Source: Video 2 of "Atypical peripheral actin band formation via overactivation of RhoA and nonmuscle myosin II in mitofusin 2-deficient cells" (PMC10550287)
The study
The authors use mouse embryonic fibroblasts (MEFs) with or without mitofusins, proteins of the outer mitochondrial membrane, to ask whether MFN2 has a role in cell shape, the cytoskeleton, spreading and migration.

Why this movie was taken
It is a re-expression test. Four panels: top left, wild-type (wt) MEFs; top right, Mfn2-null MEFs with vector (vec); bottom left, Mfn2-null MEFs expressing MFN1; bottom right, Mfn2-null MEFs expressing MFN2. Cells were trypsinised, replated on fibrinogen-coated chamber slides in complete medium and left to spread and move at random. Transmitted-light time-lapse (20x phase lens according to the methods), no fluorescent marker; the coloured lines are tracks of individual cells, used to measure velocity. One image every 10 min. The printed clock runs from 00:00 to 18:00, apparently hours:minutes; the caption instead gives 14 h 50 min. Scale bar 50 µm.

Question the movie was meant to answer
How do the cells in the four conditions spread, change shape and move over time, and does adding MFN1 or MFN2 to Mfn2-null cells make any difference?

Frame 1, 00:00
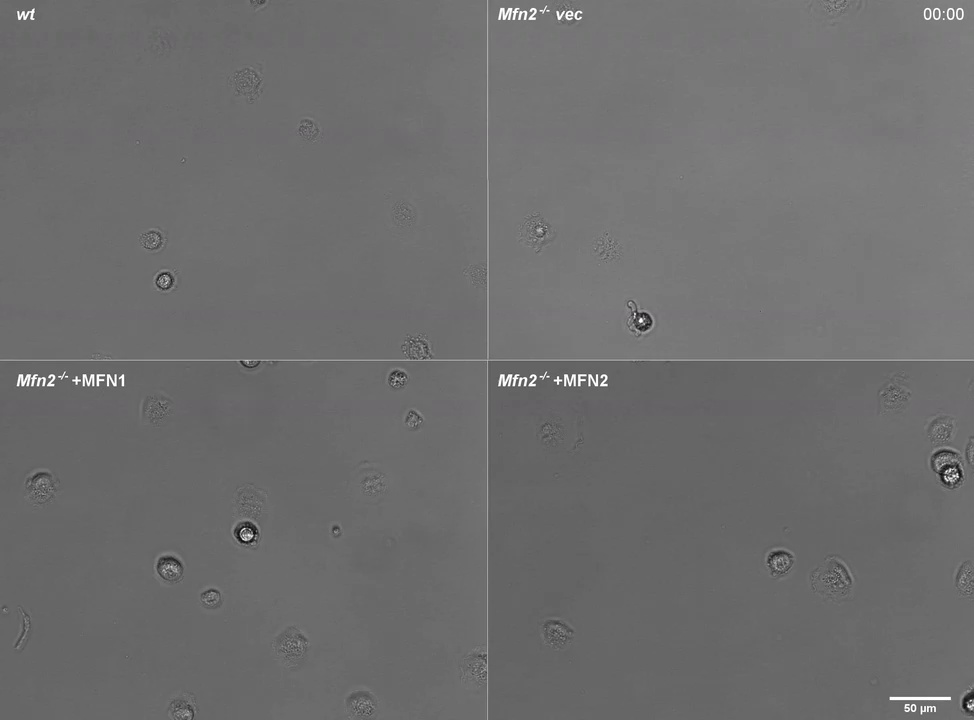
These are fibroblasts rebuilding their adhesions and actin cytoskeleton after trypsin stripped them from their substrate. Normally, integrins bind the fibrinogen coat and Rac-driven, Arp2/3-branched actin pushes a thin lamella outward. RhoA and myosin II then tension the actin into stress fibres, mature the adhesions and retract the rear, so that a round cell becomes elongated and crawls. Mitofusins sit on the outer mitochondrial membrane, where MFN1 and MFN2 both drive fusion; other work also links MFN2 to ER–mitochondria contacts, and hence to calcium and possibly actomyosin control. Comparing MFN1 with MFN2 re-expression therefore asks whether any defect in the null cells reflects lost fusion in general or something particular to MFN2.

All four populations are now in early attachment and spreading. Some cells are still compact, phase-dense spheres about 15–20 µm across, while others have flattened into faint, roughly circular discs with ragged margins, and one MFN2-expressing cell already has a broad lamella on one side. Almost none has a clear front and tail. One refractile null cell carries a looped protrusion, perhaps a bleb or a sign of poor health. Stages of spreading overlap between genotypes and the null panel holds only a few cells, so no difference can be claimed yet.

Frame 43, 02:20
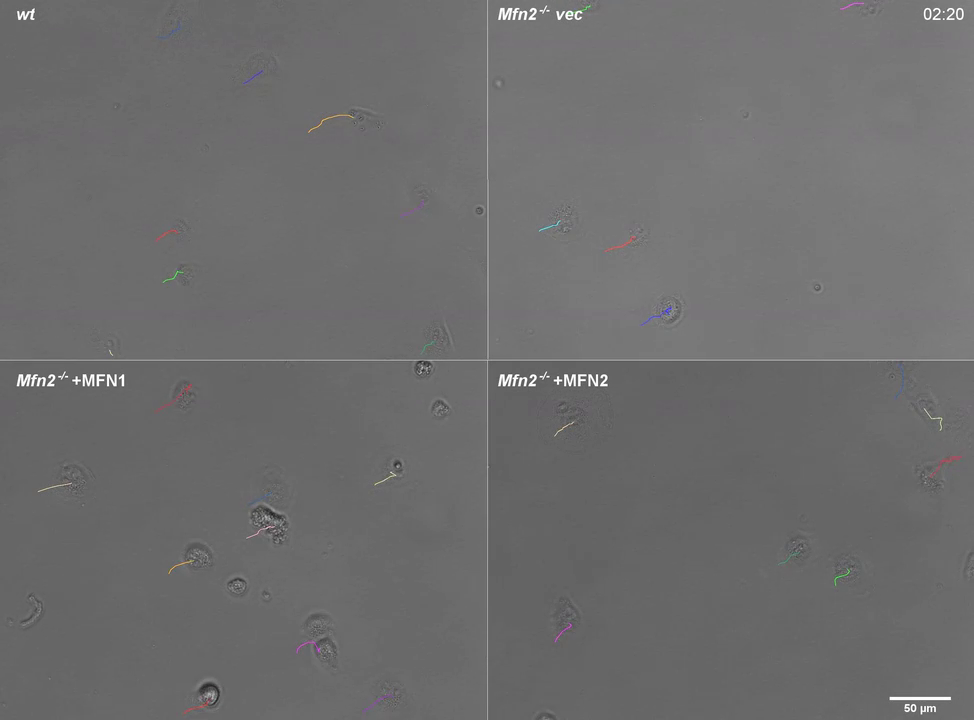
Most cells have moved from attachment into flattening, and a few are breaking symmetry. One wild-type cell elongates and travels well beyond its neighbours, mostly after 01:50, and one MFN2-expressing cell stretches from a disc into a spindle over the same half hour. Both suggest protrusion has become confined to one axis, probably as Rac-driven extension and myosin contractility separate in space. Most other cells share a shift of about 24 µm, nearly all in the first hour, with inert particles; that is stage drift, not crawling.

The null cell with the looped protrusion lost it and began flattening into a disc at 01:30, which makes my suggestion of poor health less likely. The null cells remain broad and unpolarised, but so do many others.

Two MFN1-expressing cells divide. One spread cell rounds up by 01:10 and leaves two flattening daughters by 01:50. A nearby refractile sphere splits into two equal spheres at 01:30, and both daughters then bleb heavily instead of spreading. Blebs form where the membrane lifts off a contractile cortex, so cortical tension probably outlasts cytokinesis in this pair, while adhesion is slow to return. Genotypes cannot yet be separated.

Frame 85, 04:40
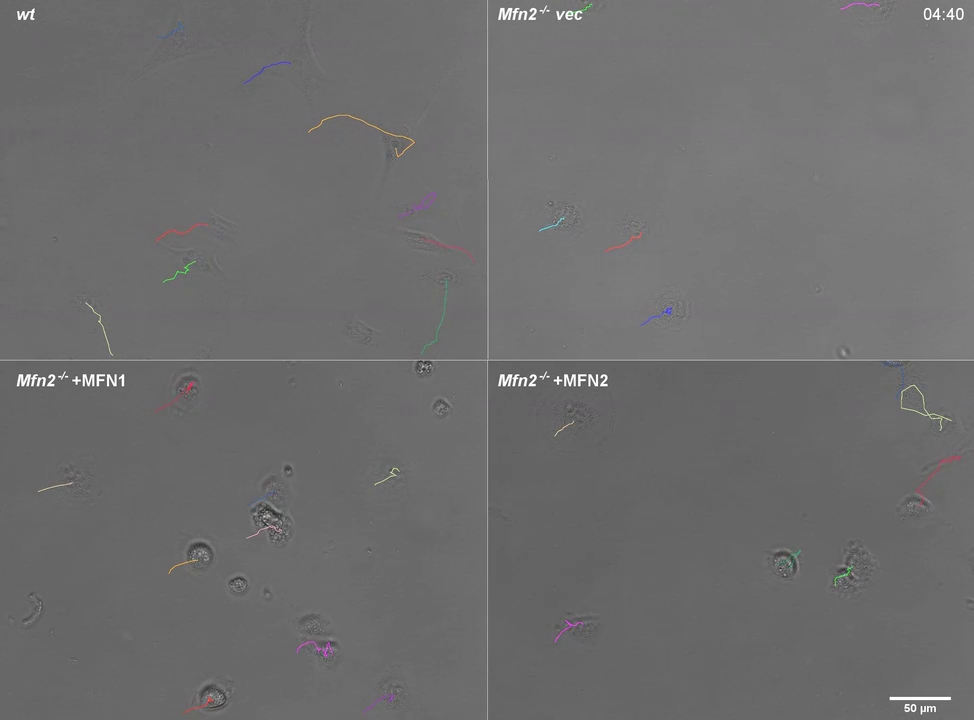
Wild-type fibroblasts have now moved from spreading to crawling, while the null cells remain at the isotropic disc stage. Several wild-type cells stretch into spindles or fans. The early migrant covers roughly 50 µm by 03:30, then lengthens across its path and turns back, suggesting its front can be dismantled and rebuilt. Another wild-type cell covers a similar distance, mostly after 03:30. Null cells flatten further but barely change position; the shared drift has stopped, so the wild-type displacement is real. Spreading without net movement suggests that null cells can adhere and protrude but do not polarise, perhaps because contractility or adhesion turnover is misregulated.

MFN1-expressing cells all stay local, some as flat discs and others compact; one rounds up by 04:10 without visible division, and the two blebbing daughters have still not spread. MFN2-expressing cells are more dynamic: one loops back, one migrates and one changes shape. A flat MFN2 cell becomes a sphere at 04:20 and two lobes at 04:30, and its daughters are flattening by 04:40, so it completes division and re-adhesion within about 30 min; its neighbour merely compacts at 04:10. The travel hints at an MFN2-specific rescue, but cells are few and the MFN1 culture may be less healthy.

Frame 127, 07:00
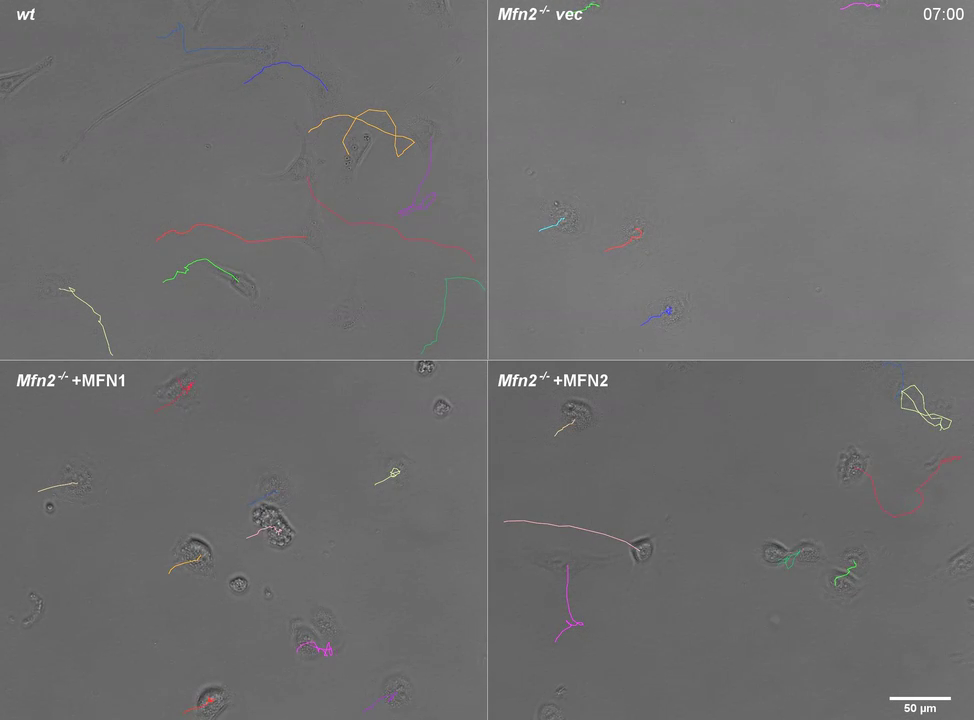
Wild-type and MFN2-expressing fibroblasts now run sustained crawling cycles, while null cells remain stalled. One wild-type cell moves steadily about 100 µm and turns; another trails a tail well over 100 µm long, suggesting that its front outruns rear detachment. Wild-type cells speed up unevenly: one that lingered for hours moves about 45 µm after 06:30.

Null cells stay flattened almost in place, so their arrest is not just slow spreading. MFN1-expressing cells reshape locally, and a compact one regains a lamella by 07:00, but none travels far.

In the MFN2 panel, a newly arrived cell covers about 110 µm after 05:50, changing from spindle to compact fan, and another makes a wide U-turn. A third rounds up by 06:10, divides by 06:30, and its daughters are separating and respreading at 07:00. This strengthens the case for an MFN2-specific rescue, probably through restored polarity and adhesion turnover rather than fusion alone, though some MFN2 cells stay local and MFN1 culture health remains a concern.

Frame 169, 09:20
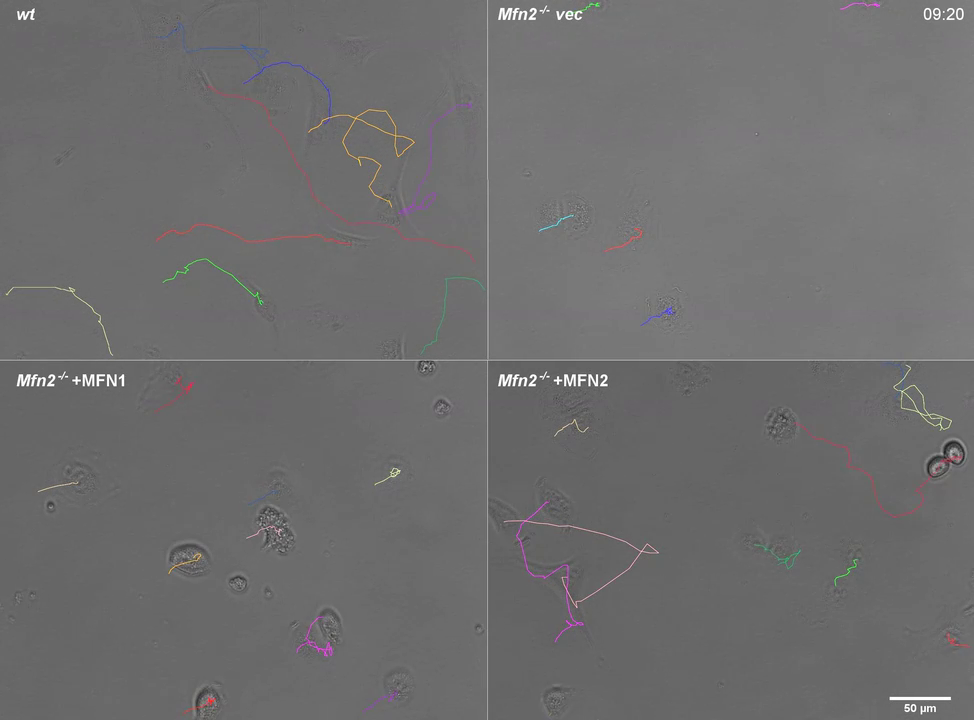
The null fibroblasts can remodel their actin cortex fast when mitosis demands it, yet still do not convert that into crawling. One flat null cell is a sphere at 08:20 and two refractile spheres by 08:30, and both daughters are flattening side by side by 08:50. Cortical contraction, cytokinesis and re-adhesion therefore work, so the defect probably lies in where and when actomyosin tension acts during interphase, not in a general lack of it. The other null cells stay in place.

One wild-type cell travels about 115 µm in a nearly straight run. In the MFN2 panel, a migrant stretches into a spindle at 07:20, collapses into a compact cell with a trailing tail by 07:40, then reverses, covering about 80 µm by 08:10; adhesion release seems to permit this fast repolarisation. Two other MFN2 cells also travel far, one as a compact fan. A very flat, stationary MFN2 cell is a sphere at 07:10, two blebbing lobes at 07:20 and flat again at 07:30, and another divides by 09:20, so MFN2 cells use the same rapid mitotic cycle; the daughters of the earlier division stay local.

MFN1-expressing cells mostly remain put, one shifting about 30 µm. The two blebbing MFN1 daughters are still attached and still blebbing almost eight hours after they separated, so their cortex stays contractile and their spreading stays blocked.

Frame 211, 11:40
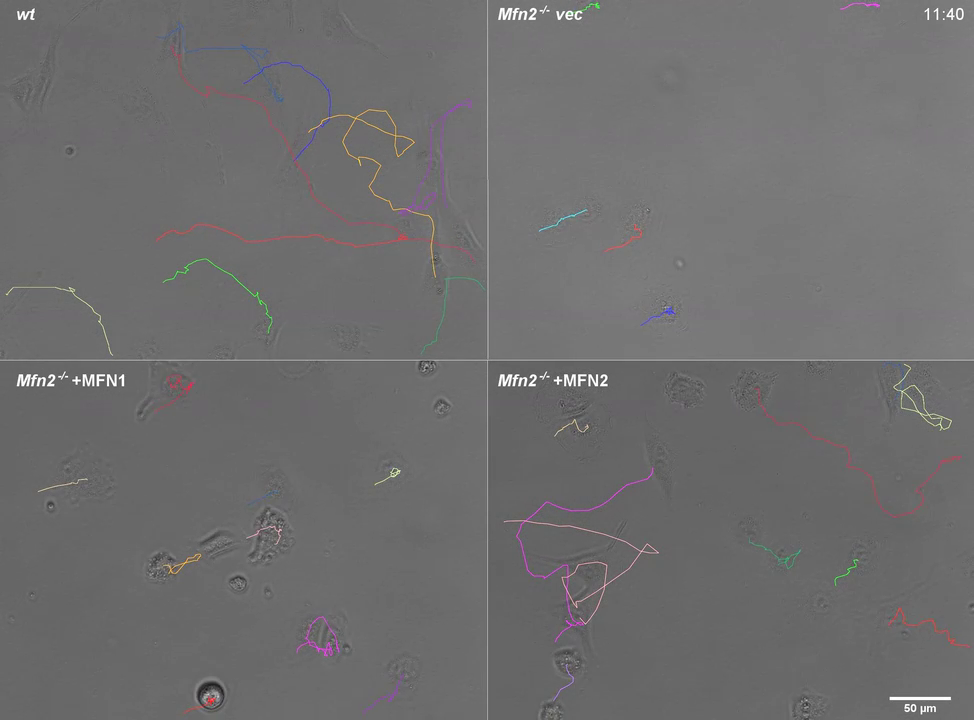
The MFN1-expressing fibroblasts prove healthier than I suggested, yet still do not turn their shape changes into travel. One becomes two joined, refractile spheres by 09:40; the daughters elongate within about 20 min and end roughly 45 µm apart. Another rounds at 10:50, is two-lobed at 11:00 and leaves two side-by-side flat daughters at 11:10, and a third is a sphere at 11:40, perhaps entering mitosis. The two blebbing daughters of the 01:30 division push out a protrusion at 10:00 and are spreading, though still partly blebbed, by 11:40; they delayed spreading for more than eight hours but did not die. Poor viability therefore explains the immobility less well.

MFN2-expressing cells keep cycling: one crawls about 90 µm, mostly after 10:00, while another stretches into a long spindle by 10:50, then shifts its body and leaves a thin trailing process. This suggests front protrusion coupled to delayed rear release. A pair of refractile daughters seen at 09:20 has flattened by 09:40. Some MFN2 cells remain local.

Several wild-type cells advance about 40–70 µm; null cells stay flat and nearly stationary. The contrast still favours MFN2-specific rescue of polarity or adhesion turnover, in few cells.

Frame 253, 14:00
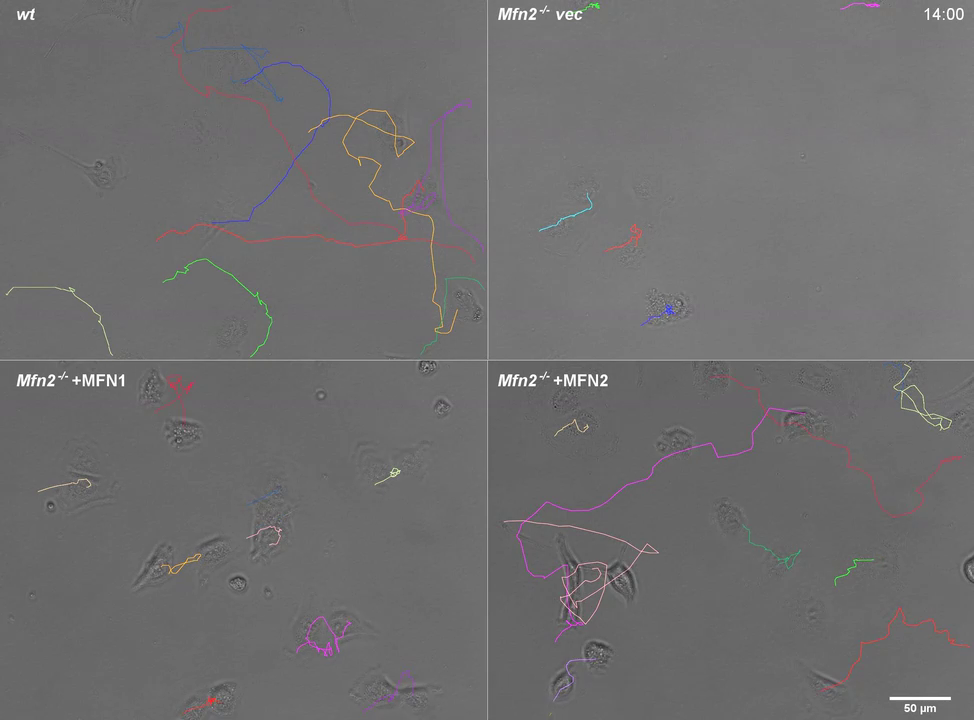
Fibroblasts divide in all three Mfn2-null backgrounds, yet large displacements still occur mainly with MFN2. The MFN1-expressing sphere I thought might be mitotic is two spheres by 11:50. Three more MFN1 cells divide at about 12:20, 13:10 and 13:20–13:40, their daughters flattening or elongating by 14:00 but staying near the division site. This culture is plainly proliferating, so poor health no longer explains its short tracks.

Two more null cells divide. One is a refractile sphere at 12:00, two blebbing lobes at 12:10 and two spreading daughters by 12:40. Another withdraws to a sphere at 13:20, leaving fine retraction fibres as it rounds, cleaves at 13:30 and is a flat, granular pair by 13:50. Null cells thus dismantle and rebuild adhesions within about half an hour for mitosis, which makes a simple failure of adhesion or contraction unlikely.

An MFN2-expressing migrant stops, rounds by 12:50 and divides at 13:00; its daughters bleb briefly and are elongating near the site by 14:00, beside a neighbouring spindle already present at 13:20. Another travels roughly 135 µm, and a third about 80 µm. Wild-type cells keep crawling, one about 90 µm, another trailing a long tail. MFN2 therefore probably acts on interphase polarity or adhesion turnover.

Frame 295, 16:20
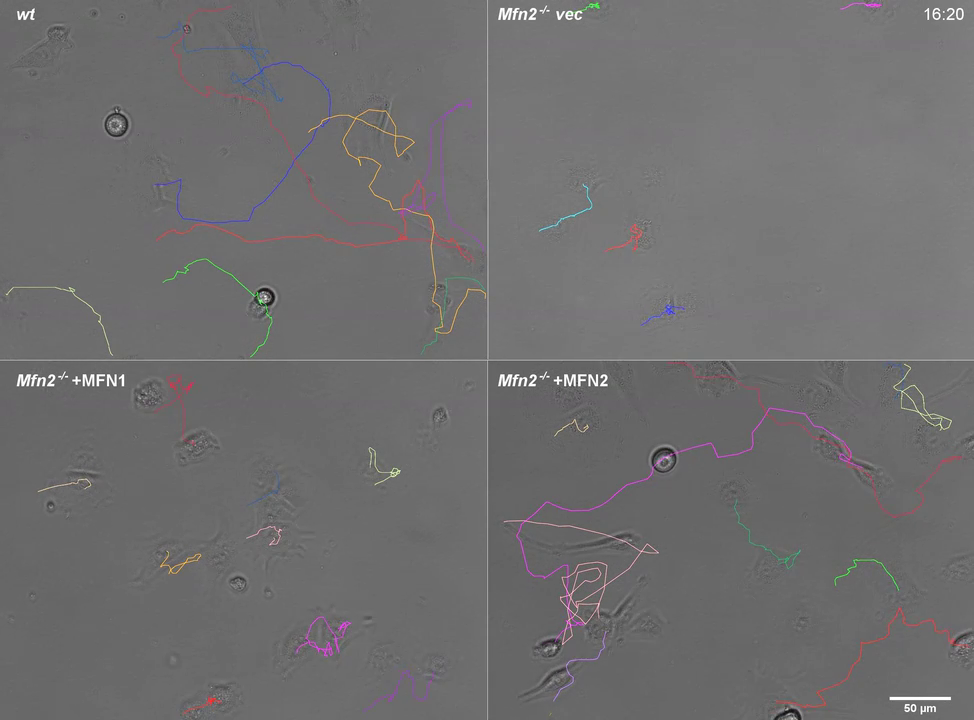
Fibroblasts with wild-type or restored MFN2 now switch between crawling and mitotic rounding, while null cells barely move. An MFN2-expressing migrant covers about 50 µm, lengthens into a spindle by 15:10, rounds by 15:30 and divides by 15:50; its daughters are elongated at 16:20. Long-range movement and division therefore alternate in one cell, as it presumably dismantles its adhesions for mitosis and then rebuilds a polarised axis. A neighbour rounds from 15:50, probably entering mitosis, and the spindle beside the earlier 13:00 daughters rounds and divides at 14:20.

Wild-type cells do the same. One near the lower edge contracts at 15:10, partly respreads, is a sphere by 15:50 and divides by 16:20, one daughter flattening before its sister. A wild-type fan becomes a sphere at 16:00 and shifts tens of micrometres between frames, so it is barely attached, probably in mitosis. Another turns and ends about 55 µm away.

An MFN1-expressing cell divides by 14:40, and its daughters flatten within 30 min but stay near the site; another MFN1 cell shifts about 30 µm. A null cell at the edge of view contracts at 15:30–15:40 and is flat by 15:50. Re-adhesion without much travel again suggests that MFN2 matters for sustained polarity or adhesion turnover.

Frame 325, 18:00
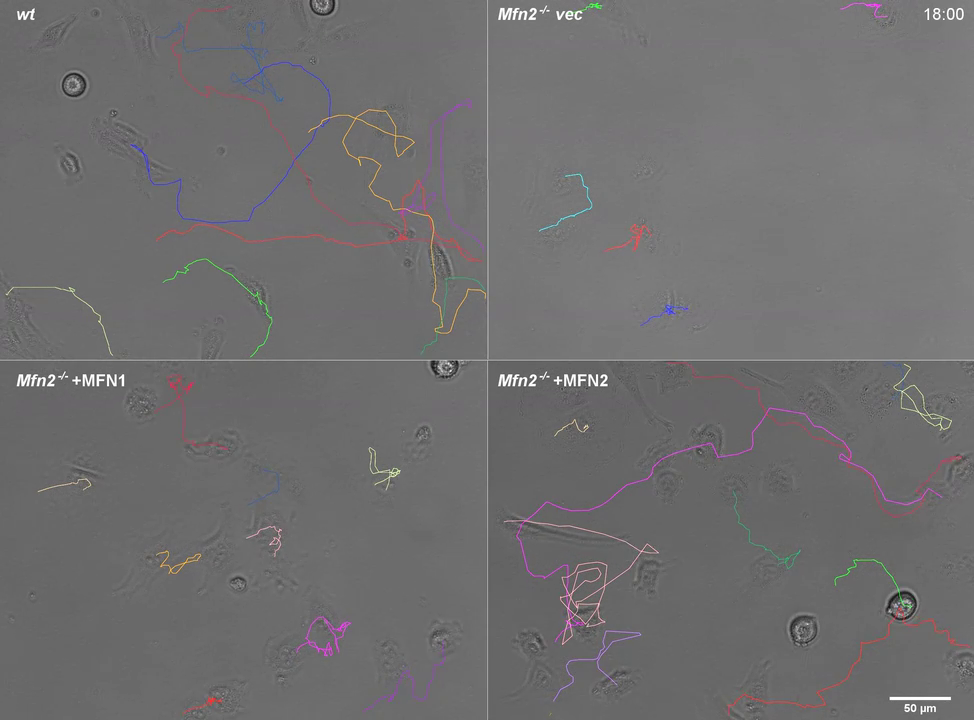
MFN2-expressing fibroblasts still alternate division with crawling, while null and MFN1-expressing cells largely stay local. In the MFN2 panel, the rounded neighbour divides by 16:30 and its daughters are flattening by 16:50. One spindle daughter of the 15:50 division travels roughly 70 µm; its sister compacts by 17:00 but still moves about 45 µm the other way, so the two leave the division site in opposite directions at different speeds. Two other flat MFN2 cells become spheres between 17:40 and 18:00, probably entering mitosis.

The rounded wild-type fan is two lobes by 16:30; its daughters stay refractile and joined until about 17:10, slower to re-adhere than other pairs. A wild-type migrant crawls up to them, rounds by 17:20, divides by 17:40, and its daughters are flat by 17:50. Another wild-type cell near the lower edge also divides by 17:40. Wild-type cells thus show the same alternation of crawling and division.

One MFN1 cell shifts about 30 µm, and a null cell less than 20 µm. Over the whole movie, adhesion, spreading and rounding do not require MFN2, but sustained travel is restored mainly by MFN2. MFN1's weak effect argues against lost fusion alone, though expression levels and actin are not shown.

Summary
After trypsin, fibroblasts must re-adhere, spread, break symmetry, and then couple front protrusion to rear release in order to crawl. At 00:00 all four populations were compact spheres or roughly round discs. By 04:40 several wild-type cells had become spindles or fans and were crawling, while null cells were flat, unpolarised discs. By 09:20 wild-type and some MFN2-expressing cells had covered 100 µm or more, turning, reversing and trailing tails. Null cells stayed nearly in place to 18:00, although three divided (08:30, 12:10, 13:30) and reflattened within about half an hour. MFN1-expressing cells divided repeatedly, about nine times between 01:30 and 14:40, and later elongated, but mostly remained local. One MFN2 migrant crawled, divided by 15:50, and had a daughter that crawled on; a wild-type migrant likewise divided by 17:40. Attachment, flattening, cytokinesis and re-adhesion therefore continued without MFN2, whereas sustained travel was rare. Probably MFN2 supports interphase polarity or adhesion turnover, but actin, adhesions and mitochondria were not visible.

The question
The movie answers this partly. Null cells spread but remain broad and move little: the five tracks end about 20–50 µm from their start at 18:00, and about 24 µm of shift in the first hour is drift shared with inert particles. Adding MFN2 restores elongation and long travel in several cells, one path exceeding 400 µm, though others stay local. MFN1 allows some elongation by 14:00 but little travel, mostly under about 80 µm net. The frames at 04:40, 09:20 and 18:00 show the contrast best. One field per condition, five tracked null cells, differing cell densities, unknown expression levels and the clock–caption mismatch prevent firm rates or proof of MFN2 specificity.

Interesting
1. An MFN2-expressing migrant, between 14:00 and 18:00, retraces in reverse much of the route an earlier cell had taken by 09:20. It may be following deposited matrix or membrane remnants. Confidence is low, since chance is possible. Test: compare track overlap with randomised tracks, label fibronectin and retraction fibres, and repeat with matrix deposition blocked.

2. Three null cells round, divide and re-adhere, each within about half an hour, yet null cells barely crawl. Loss of MFN2 may misregulate contractility or adhesion mainly in interphase. Confidence is moderate for the behaviour and low for the mechanism. Test: image RhoA and calcium sensors and paxillin turnover through mitosis, and try graded ROCK or myosin inhibition.

3. Two MFN1-expressing daughters of a 01:30 division bleb in place for more than eight hours before spreading from about 10:00, whereas other MFN1 daughters flatten within about 30 min. Their cortex may have stayed too contractile, or too weakly linked to membrane and substrate, after cytokinesis. Confidence is moderate for the behaviour and low for the cause, with a single pair. Test: follow many MFN1 divisions with myosin and membrane markers, matched expression and an empty-vector control at equal density, and try mild myosin inhibition.

